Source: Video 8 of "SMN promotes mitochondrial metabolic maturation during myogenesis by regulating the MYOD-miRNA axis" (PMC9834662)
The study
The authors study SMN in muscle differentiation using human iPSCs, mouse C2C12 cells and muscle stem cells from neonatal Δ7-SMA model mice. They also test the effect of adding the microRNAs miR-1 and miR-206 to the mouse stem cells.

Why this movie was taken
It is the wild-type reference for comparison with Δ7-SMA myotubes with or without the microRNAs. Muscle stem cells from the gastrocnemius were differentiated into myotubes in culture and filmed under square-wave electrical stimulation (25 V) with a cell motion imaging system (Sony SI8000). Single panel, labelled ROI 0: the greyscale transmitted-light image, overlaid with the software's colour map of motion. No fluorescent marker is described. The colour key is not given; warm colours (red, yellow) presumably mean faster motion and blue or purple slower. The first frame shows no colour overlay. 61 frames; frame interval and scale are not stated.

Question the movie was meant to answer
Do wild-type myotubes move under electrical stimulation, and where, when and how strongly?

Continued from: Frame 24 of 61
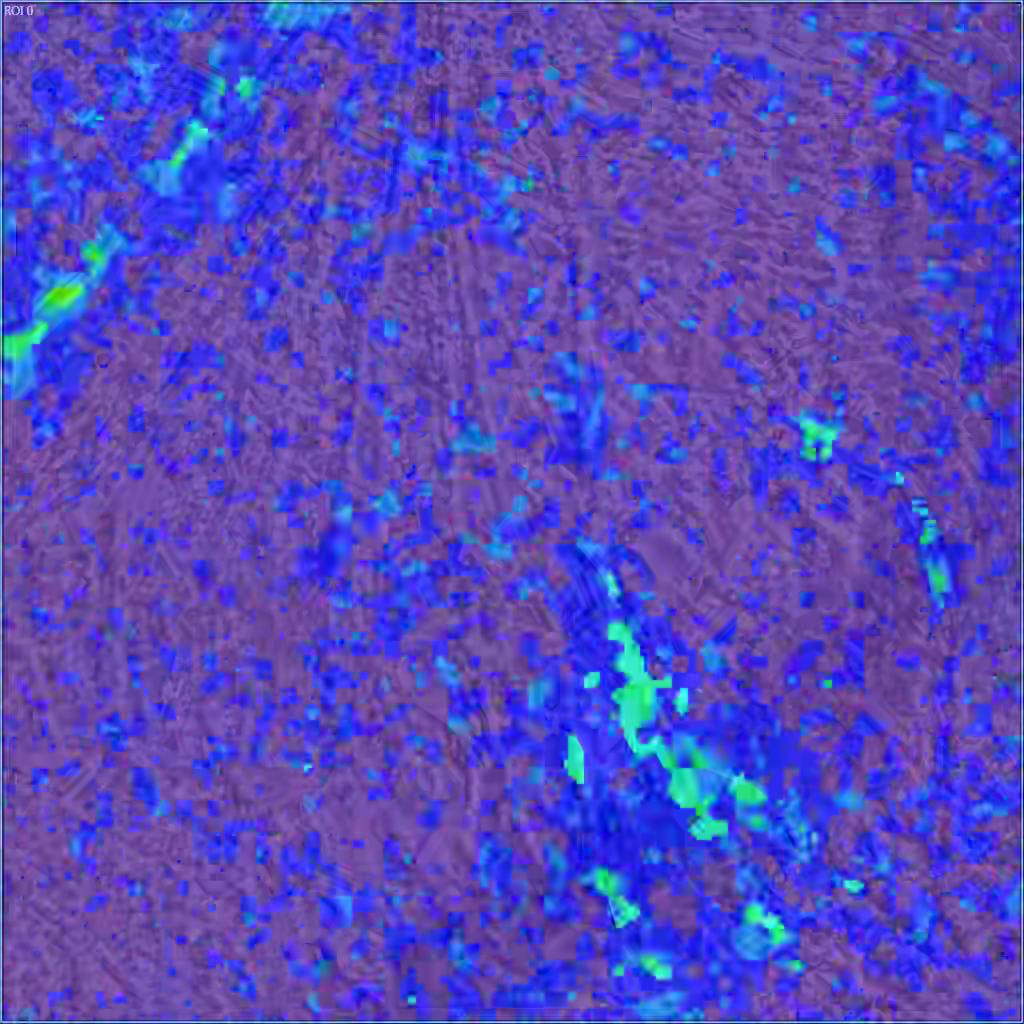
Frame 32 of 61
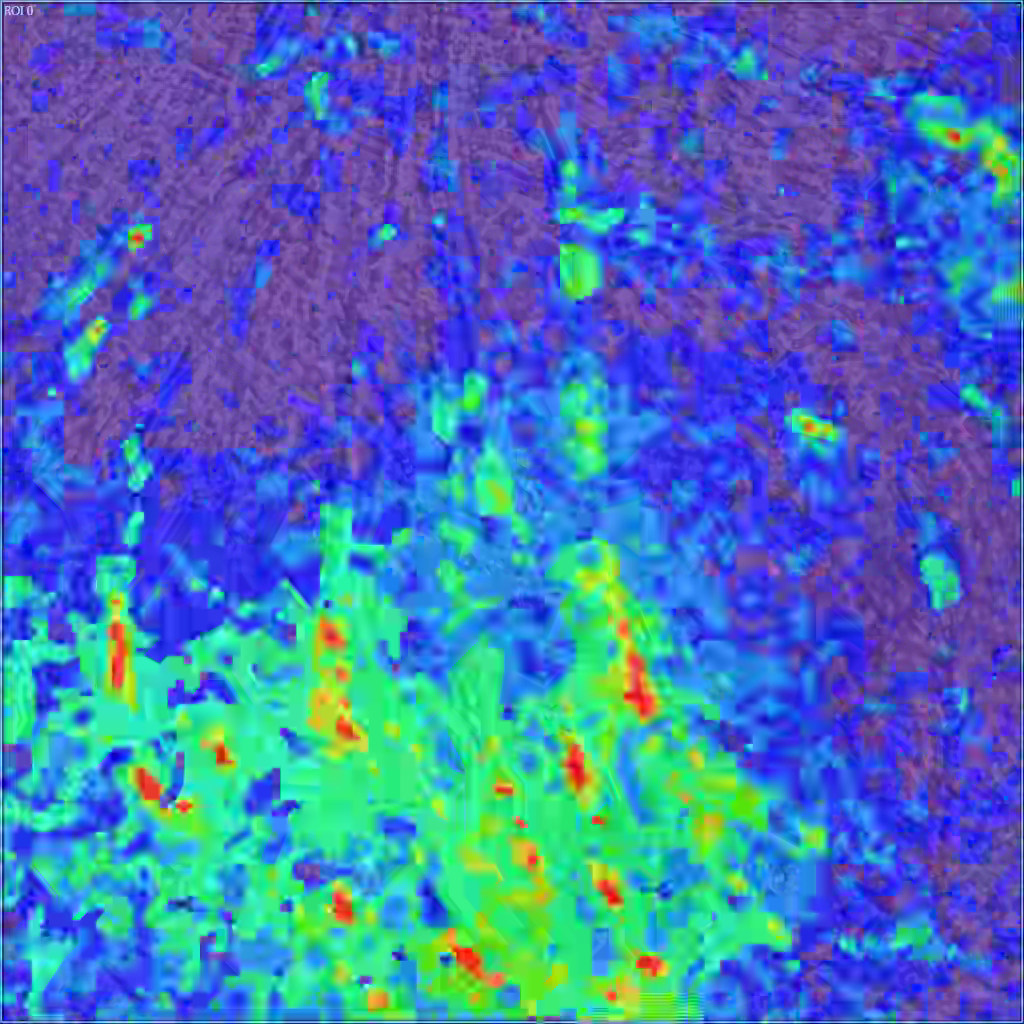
The wild-type myotubes complete one twitch, give a partial response, then fire together again. By frame 25 slow motion has returned across many of the central tracts, and it is nearly gone by frame 27. This favours frame 24 as a pause near peak shortening, followed by re-lengthening as SERCA clears calcium.

At frame 28 one central tract moves fast with a few neighbours and outlying strands, largely the frame 24 stragglers. Those cells may have the lowest excitation threshold, or sparse sampling may have caught only a twitch's late phase; the limited recoil afterwards favours true partial recruitment.

The inner fanned-out strand that fired at frame 15 moves fast again at frame 29, and at frame 30 it is quiet while its outer neighbour, the tract of frames 8 and 24, moves instead. Taking turns suggests that these cells release calcium independently, probably spontaneously, although a delayed response or mutual stretching is possible. After near-rest at frame 31, many separated strands start within one step at frame 32, including that same central tract, amid a broad, probably dragged sheet. Main bursts still recur every four to six frames, consistent with pacing, while cells radiating from the convergence zone stay mostly slow.

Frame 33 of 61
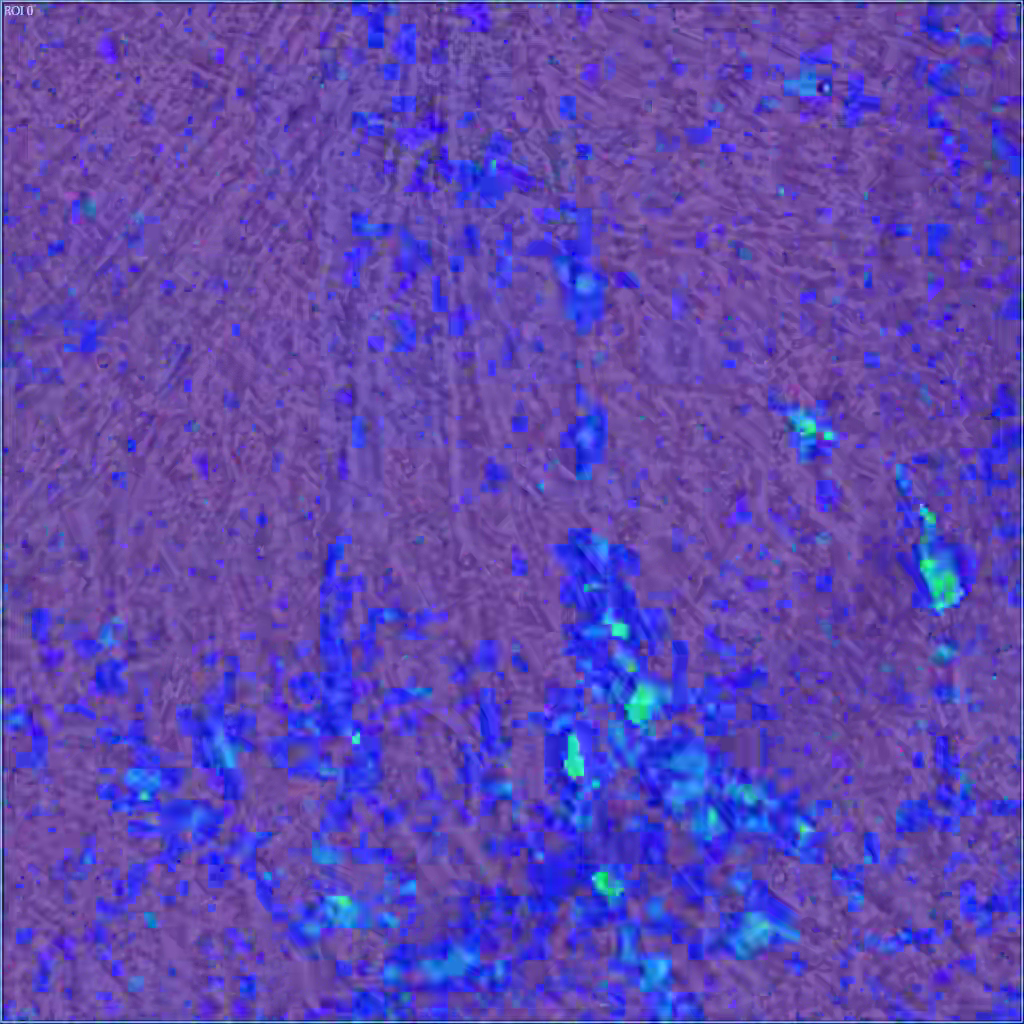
The wild-type myotubes again stop almost together after the frame 32 twitch, so its fast phase lasts about one frame step, as at frame 23. The broad moderately moving sheet is gone, while slow remnants persist at several of the former fast cores, especially along one central tract. This fits force-generating cells that are still finishing shortening or starting to re-lengthen after neighbours are no longer being dragged detectably. The quiet could again be a turning point near peak shortening; renewed slow motion in the same tracts would support that.

One outlying flank strand is the exception: it was only moderately active at frame 32, and now keeps that speed over a longer stretch of its axis. It probably has slower calcium release or relaxation, or responded later, although spontaneous firing is possible. Other outlying strands that moved fast at frame 32 have almost stopped, so these kinetics differ from cell to cell rather than simply with distance from the central tracts.

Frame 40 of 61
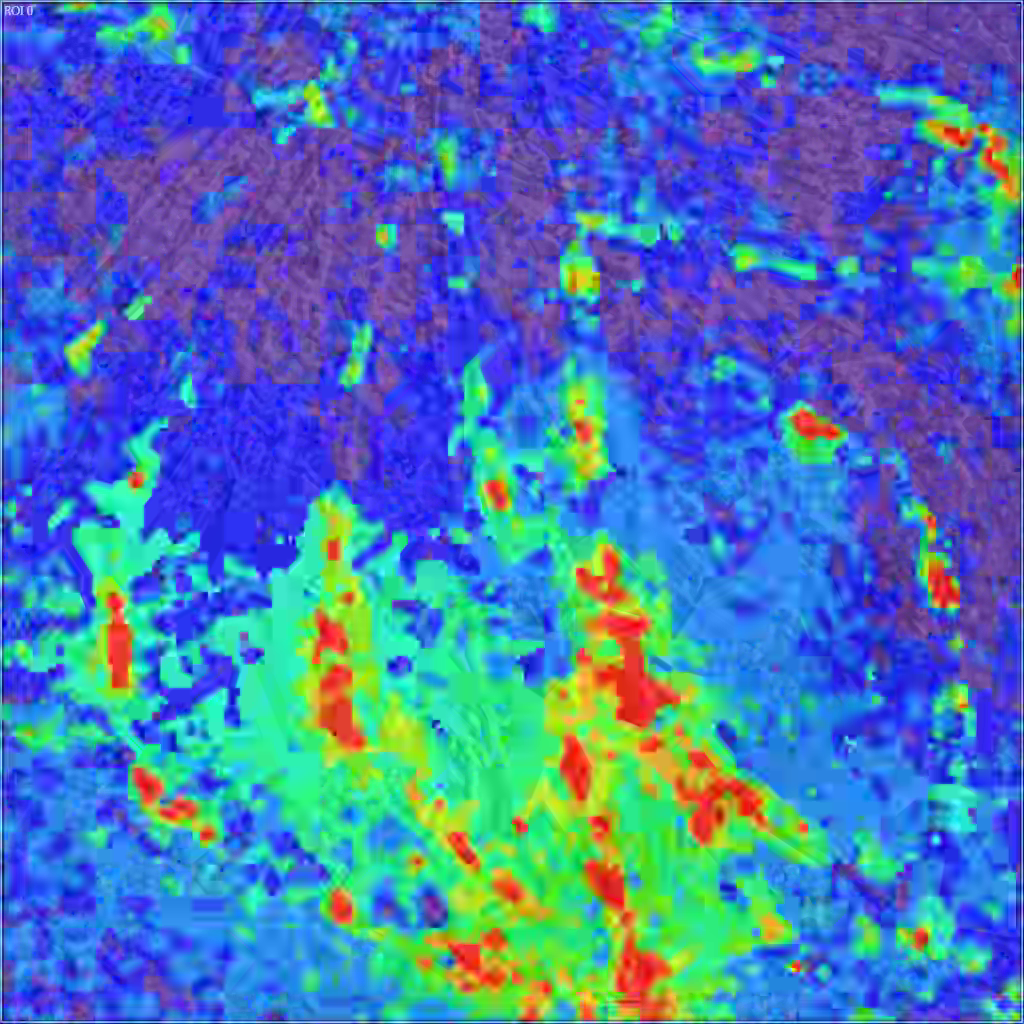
The wild-type myotubes relax fully, then fire together in their broadest response yet. Motion nearly vanishes by frame 34, and slow motion returns at frame 35 along the central tracts that had been fast at frame 32. This again fits re-lengthening as SERCA clears calcium, although it starts a frame later than after earlier twitches, so a weak second activation is possible. Frames 38-39 are as quiet as any baseline so far.

At frame 40 central strands, both flanks and a curved outlying tract speed up within one frame step, again favouring a shared field pulse. The fast cores include the central tract and the flank strand still moving at frame 33, so those cells remain excitable. The sheet between them is probably mostly dragged, and many cells radiating from the convergence zone stay slow.

The gap since frame 32 is eight frames, longer than before; a skipped, weak or briefly sampled response near frames 35-36 could explain it. Longer rest might also let calcium stores refill and strengthen this twitch, but sampling nearer peak speed could look the same.

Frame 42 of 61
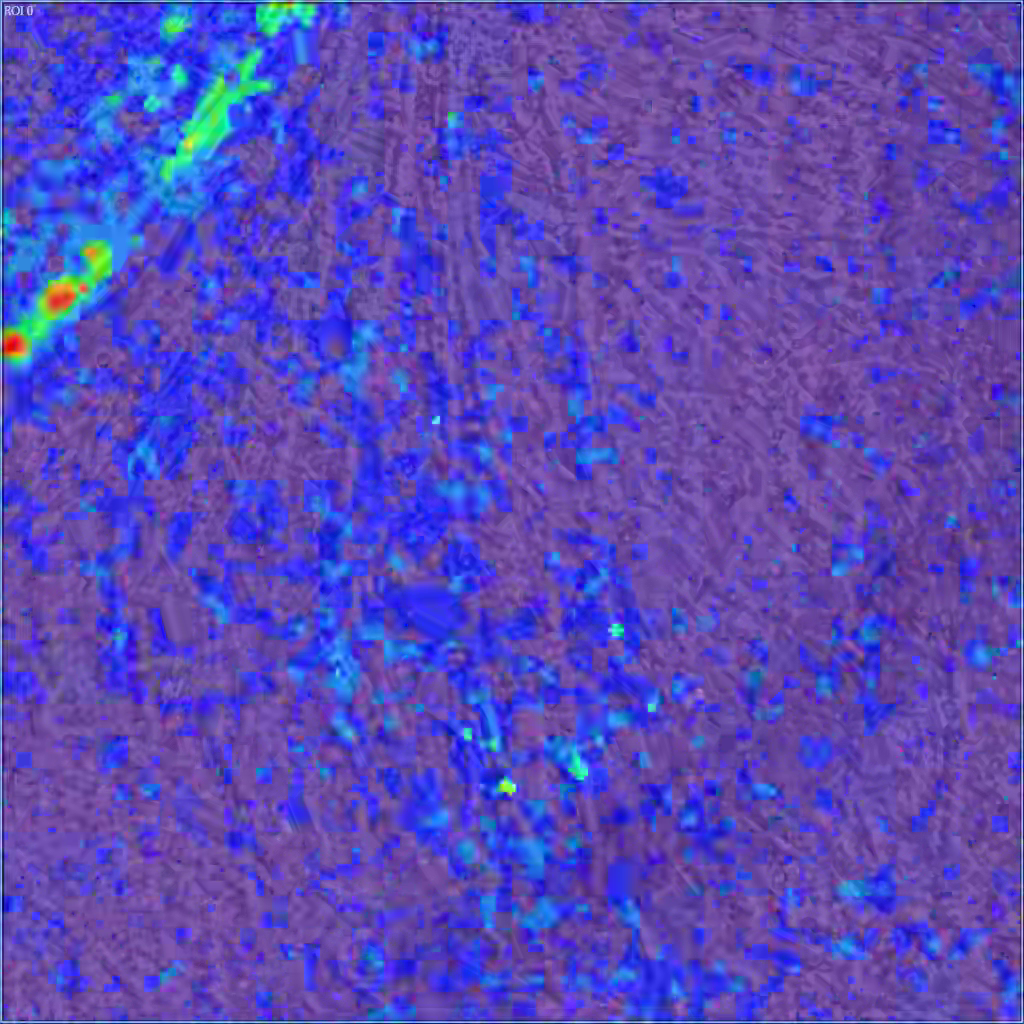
The wild-type myotubes stop their broadest twitch within one frame step, then one tract fires without the rest. At frame 41 the dragged sheet is still, and moderate motion survives only in parts of a central tract and a flank strand that were fast at frame 40, again suggesting slower kinetics in those cells. By frame 42 faint slow motion lines several central tracts, including ones quiet at frame 41. This fits re-lengthening as SERCA clears calcium, though it is weak after so broad a twitch; much of the recoil may be too slow to register or fall between samples.

The outer fanned-out tract goes from near rest to fast, axis-aligned motion at frame 42, while other tracts stay slow. It fired almost alone at frames 24 and 30 too, but less strongly, and its inner neighbour did so at frames 15 and 29. This supports independent, probably spontaneous calcium release in the fan. Each solo burst of the outer tract follows central activity by one or two frames, so a delayed response or mechanical triggering by stretch remains possible, but after frames 17 and 32 it showed only slow motion.

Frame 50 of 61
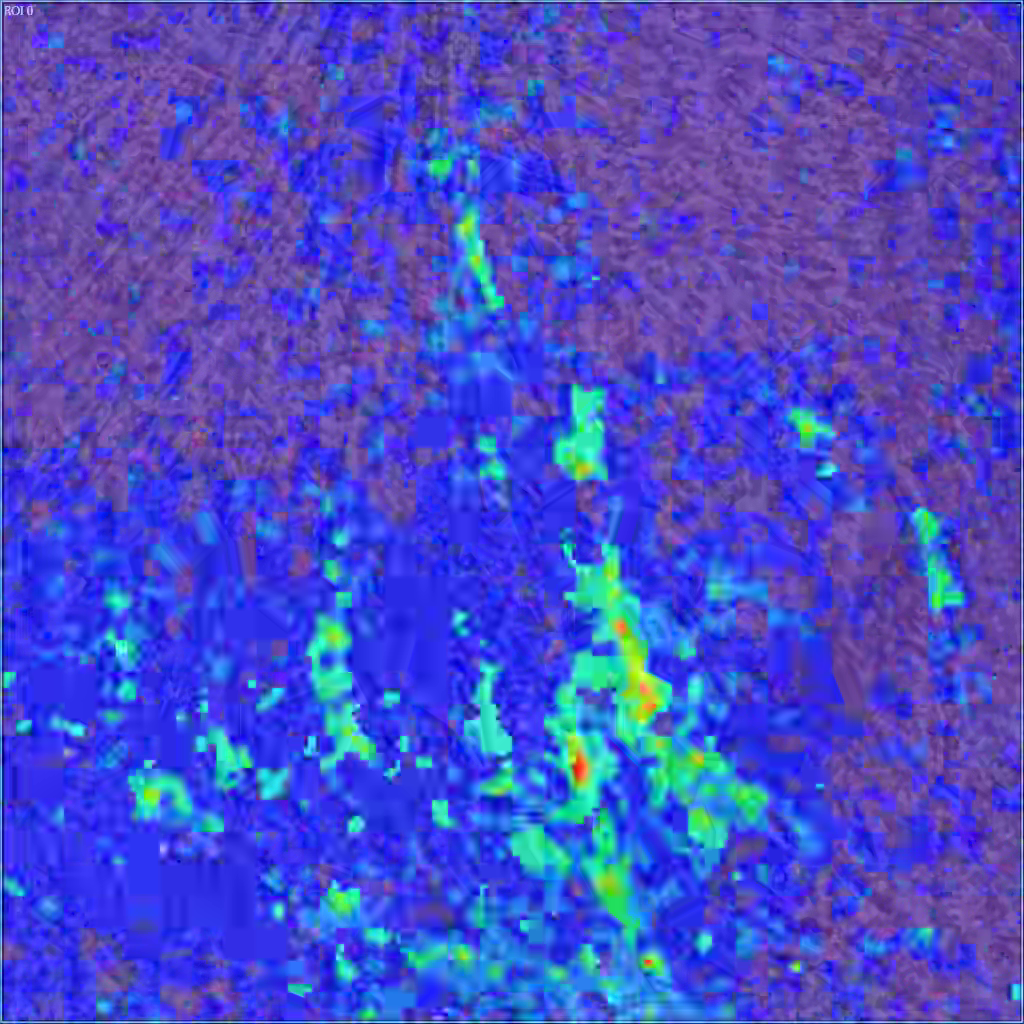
The wild-type myotubes rest, give a partial response, then fire together again. The outer fanned-out tract stops by frame 43 and stays slow even at frame 50 when the central tracts fire, so its bursts remain probably independent of them.

Frames 43-46 stay mostly quiet. At frame 47 one central tract moves at moderate speed along its axis with slow neighbours. At frame 48 that tract is quiet and a long, curved strand on the flank below the fan moves along its axis almost alone. Parts of this strand were among the moving sites at frames 32 and 40, so it can join shared responses; its solo burst is probably spontaneous calcium release, or a delayed response. The layer is near rest by frame 49.

At frame 50 the central tract is among the fastest, joined within one step by other central strands and both flanks. Its repeated early or solo engagement fits a low excitation threshold or more mature sarcomeres, and the slow sheet around the cores is probably mostly dragged.

The spacing (40, 47, 50) weakens my claim of regular pacing, although brief twitches falling between samples could hide pulses. So strong a response only three frames after a partial one also gives little support to the idea that long rest is needed to refill calcium stores.

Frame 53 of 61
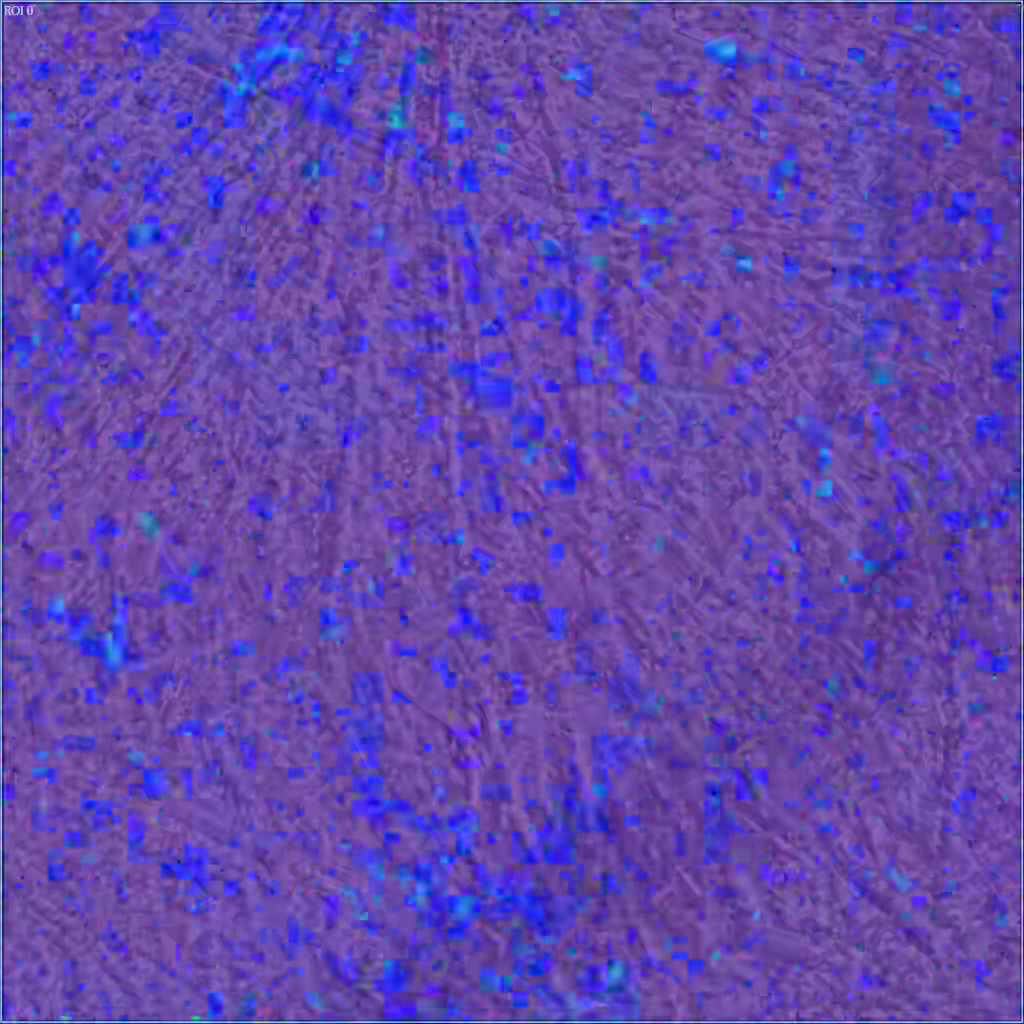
The wild-type myotubes complete a full twitch cycle in about three frame steps, as after frame 17. At frame 51 the broad sheet has mostly slowed or stopped, but parts of the fast central tract, a neighbouring branch and two flank strands still move at moderate speed. Cells in these places have outlasted their neighbours before, so slower calcium release or relaxation is probably a stable property of particular myotubes.

At frame 52 slow motion spreads back over much of the area active at frame 50, now without fast cores. Fast, focal motion followed by slow, diffuse motion fits active shortening, then re-lengthening as SERCA clears calcium and the stretched layer recoils; a weak second activation remains possible.

Strands fanning out from the convergence zone also move slowly at frame 52, through recoil or a weak contraction of their own. By frame 53 only scattered slow patches remain, so the layer has returned close to baseline without sustained contraction.

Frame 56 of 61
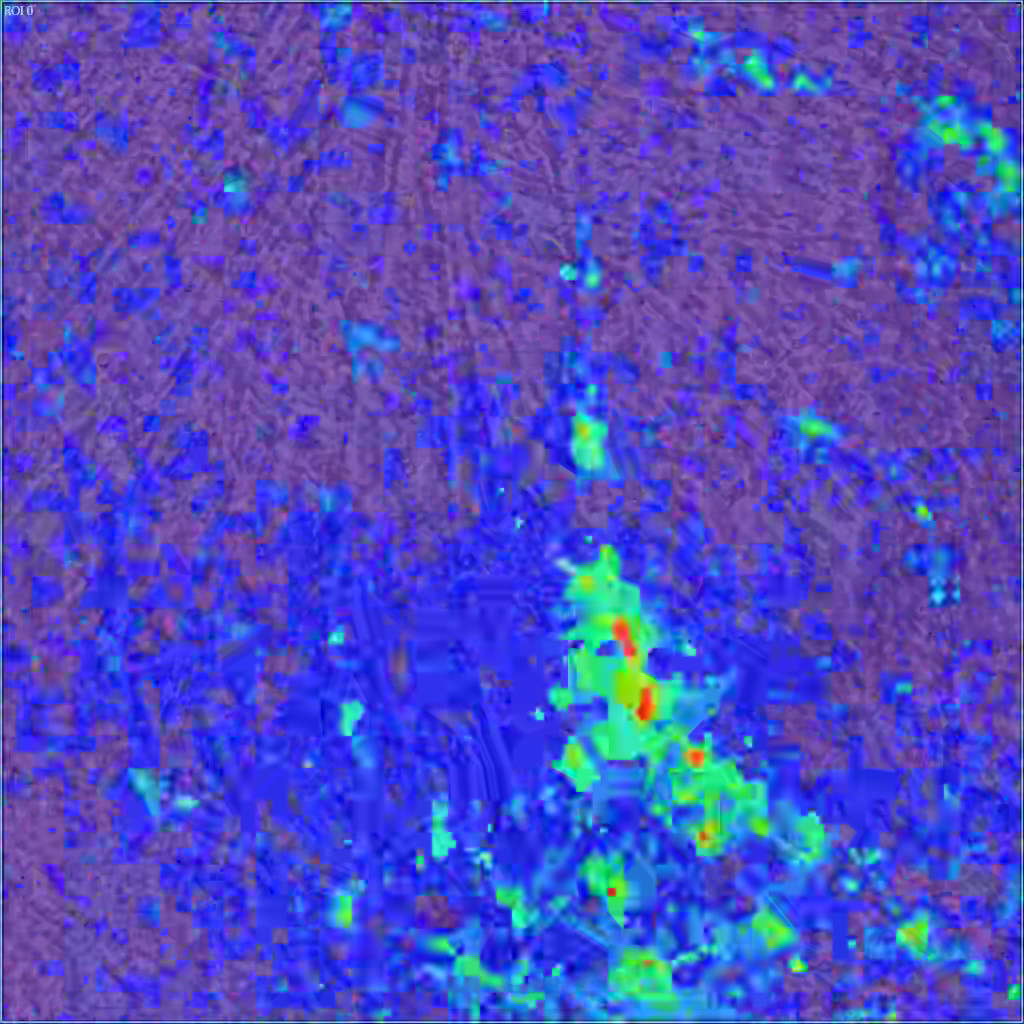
The wild-type myotubes finish relaxing, then give another response centred on one tract. Slow motion keeps thinning until frame 55, among the quietest states so far, so frame 53 was still the tail of relaxation. Strands near the convergence zone are among the last to settle, still creeping at frame 54, which fits passive recoil more than active force.

At frame 56 one central tract moves fastest, with branches continuing along its axis, while a curved outlying tract and several flank strands start within the same frame step. Onset from rest in such distant cells again favours a field pulse triggering calcium release in each cell. About 4% of the field reaches moderate speed or faster, against about 27% at frame 40, and the pattern closely resembles the partial response at frame 28. Either the same excitable cells are recruited again, or sampling has caught the same phase of a reproducible twitch. The slow sheet lies largely to one side of the tract and probably consists of dragged neighbours, though compression exaggerates its extent. Cells radiating from the convergence zone again contribute little.

